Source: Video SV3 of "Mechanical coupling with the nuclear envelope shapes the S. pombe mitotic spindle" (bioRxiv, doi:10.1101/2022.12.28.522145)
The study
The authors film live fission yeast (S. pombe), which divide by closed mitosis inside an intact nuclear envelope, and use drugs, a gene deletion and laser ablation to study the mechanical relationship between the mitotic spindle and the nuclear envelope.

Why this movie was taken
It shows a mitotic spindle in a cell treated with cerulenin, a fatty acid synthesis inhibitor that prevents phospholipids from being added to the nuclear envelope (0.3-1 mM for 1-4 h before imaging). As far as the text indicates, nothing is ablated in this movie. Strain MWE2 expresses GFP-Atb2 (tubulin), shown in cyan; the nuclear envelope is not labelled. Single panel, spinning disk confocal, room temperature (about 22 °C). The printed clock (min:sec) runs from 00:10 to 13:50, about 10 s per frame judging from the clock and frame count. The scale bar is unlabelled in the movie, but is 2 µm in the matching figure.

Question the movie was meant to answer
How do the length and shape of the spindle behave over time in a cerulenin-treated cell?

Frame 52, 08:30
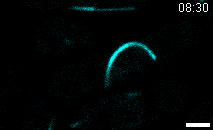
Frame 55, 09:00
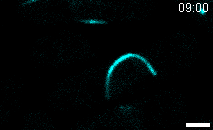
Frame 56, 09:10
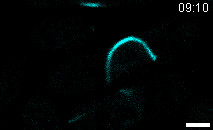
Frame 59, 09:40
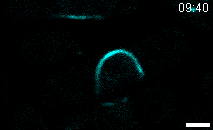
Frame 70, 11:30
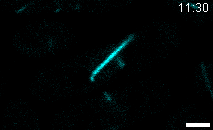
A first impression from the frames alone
Bent spindle breaks without ablation and the freed part recoils straight within one frame. Seen: the arm splays at 10:00, is dim and sharply bent by 10:10-10:20, the rest is straight at 10:30, and a short remnant is left at 10:40. No cut is reported for this movie, so the cell seems to have done its own severing experiment. Inference: recoil in about 10 s shows the bow stored elastic energy and was held by load at the poles, and was not set permanently into a curved shape. The splay before failure suggests crosslinks yielded before the microtubules parted.

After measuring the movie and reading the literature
Over-bent spindle breaks itself and springs straight
In one yeast cell whose nucleus cannot grow its membrane, the bowed division spindle frays, kinks beside its bright middle and comes apart with no reported laser cut, and the larger piece is straight one frame (10 s) later.

What cannot be tested comes first. This is one break in one cell, in one plane, every 10 s, with only tubulin labelled. Light damage, depth, envelope integrity and crosslinker behaviour have no direct control, and the other four movies are laser experiments that do not show how often uncut spindles break.

Fission yeast divide their nucleus without opening it, so the spindle pushes against the nuclear envelope. When cerulenin stops the envelope growing, the spindle bows. Here the bow fails. By 09:50 it is an arch of about 7.2 um whose ends are 3.9 um apart. At 10:00 the right arm separates into two strands. At 10:10-10:20 bending concentrates at 4.5 um along the arch, near where the bright midzone meets the dim arm; peak curvature rises from about 0.7 to 1.1 per um. At 10:30 that stretch, which had turned 92 degrees, is a straight rod of 4.3-4.5 um. The arm, 2.3 um, is still present, doubled back to its pole; ten seconds later a 0.8 um stub remains. So straightening precedes loss of the arm, a correction to the first reader.

A break fits better than a burst nucleus. In the envelope-ablation movie the nucleus empties within about 6-9 s and the spindle straightens whole. Here tubulin haze still surrounds the rod and stops sharply outside it. This is not decisive: mean haze fell across the break while its brightest pixels did not, because the measured region changed. The one laser-cut bent spindle movie also straightens at once, which supports elastic bending under load at the poles, an inference.

Several results cut the other way. The left arm is equally dim and survived. Signal in the straightened piece rose by about a third, so it came into focus or gained folded microtubules, and all lengths are projections. The poles approached less than after laser cuts, and the second piece in SV4 fades while this rod persists. That crosslinks yielded first is about even or less.

The rod's free end reaches 1.2-1.5 um beyond the haze; an envelope sleeve is conjecture.

The paper cites this movie only for bending and already draws the recoil argument from laser cuts. I viewed Figs 1-4 and read the supplement's text, but did not view Supplementary Figs 1-3. The nearest opened paper reports that 11% of dgk1-deleted cells buckle and break spindles inside the envelope, citing fatty-acid-deficient cells as precedent. What remains new is the resolved sequence in a single cell: a clear example of known behaviour.

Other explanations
(1) Envelope rupture released the load, as in SV5 and Fig. 3. FOR: straightening within seconds; mean haze is lower after the break (region changed). AGAINST: in SV5 the spindle straightens whole and the nuclear marker empties within about 6-9 s; here the spindle folds, and haze remains sharply confined in frames 64-69. No NLS marker and no rupture control in this strain. About 0.1.
(2) The arm only left focus or was already detached. FOR: signal of the straight piece rose about a third at frame 64, so focus or tilt did change. AGAINST: arm, fold and pole are all visible in frame 64 and projected lengths nearly add up. About 0.07 for the whole event, about 0.3 for the arm loss alone.
(3) Photodamage. FOR: steady dimming; no light-dose control. AGAINST: failure is at peak curvature and the rod persists over 3 min without shortening. About 0.2 as a contributor; not testable here.
(4) Unreported ablation. FOR: the lab ablates in this strain, and the SV3 legend times (10:00-15:00) do not match this file (about 03:00-10:20). AGAINST: no blank or marked frame, change spread over 3 frames, 10 s rather than 3.5 s interval. About 0.04.
(5) Programmed spindle disassembly. AGAINST: the midzone piece persists and does not shorten. About 0.05.
(3) may act together with the main explanation.

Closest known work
NEAREST, opened: PMC7619396: dgk1-deleted S. pombe; 31% of cells buckle, and in 11% 'the mitotic spindle buckled and broke within the confines of the NE'; it says cells unable to make fatty acids do the same, citing Yam et al. 2011. Same: spontaneous break of a buckled spindle inside a non-expanding nucleus. Differs: genetic cause; the passages read give no site, splay or recoil. What is left as new: the resolved sequence (splay, kink near the midzone border, fold, straightening before arm loss), in one cell.
- PMC4290452, Ward 2014 (opened in part): buckling then breakage is 'a common failure mode' with condensation, envelope or spindle defects.
- PMC4813296 (opened in part): fatty acid synthase inhibitor Cutin-1 gives buckled spindles and probable collapse; break not resolved in the passages read.
- PMC9018073 (opened in part): cerulenin kymographs; ase1-deletion collapse by overlap loss.
- PMC12871194 (opened in part; apparent follow-up from the same lab): curvature concentrates in the midzone, tubulin falls under compression, breakdown length shortens, splaying sometimes replaces bending in ase1-deleted cells.
- PMC4728079 (opened in part): lipin phospho-mutant nuclei collapse.
- PMC1993828 (abstract only): envelope shapes made by microtubules lacking spindle poles.
- Yam et al. 2011: not opened; known only through these papers, and may show the same event.

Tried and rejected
- Duplicated frames: none; field jumps exist but are small at 63-64.
- Envelope rupture: disfavoured because haze stays confined, not excluded; the haze level comparison across the break is inconsistent (mean falls, brightest pixels do not) because the region changed.
- 'The thinnest arm breaks': came out against; the left arm is as dim or dimmer and survives.
- Automatic tracing of frame 63 truncated the spindle (2.27 um): discarded, with its brightness ratios. Frame-61 curvature discarded because the trace jumps between strands.
- Recoil time constant: not measurable, only bounded by one interval.
- Second spontaneous break: none in 4 other movies, none of which is a long uncut cerulenin movie; Fig. 2A at 14:00 ambiguous.
- Not run: view of Supplementary Figs 1-3 as images; neighbouring-cell light-damage control.

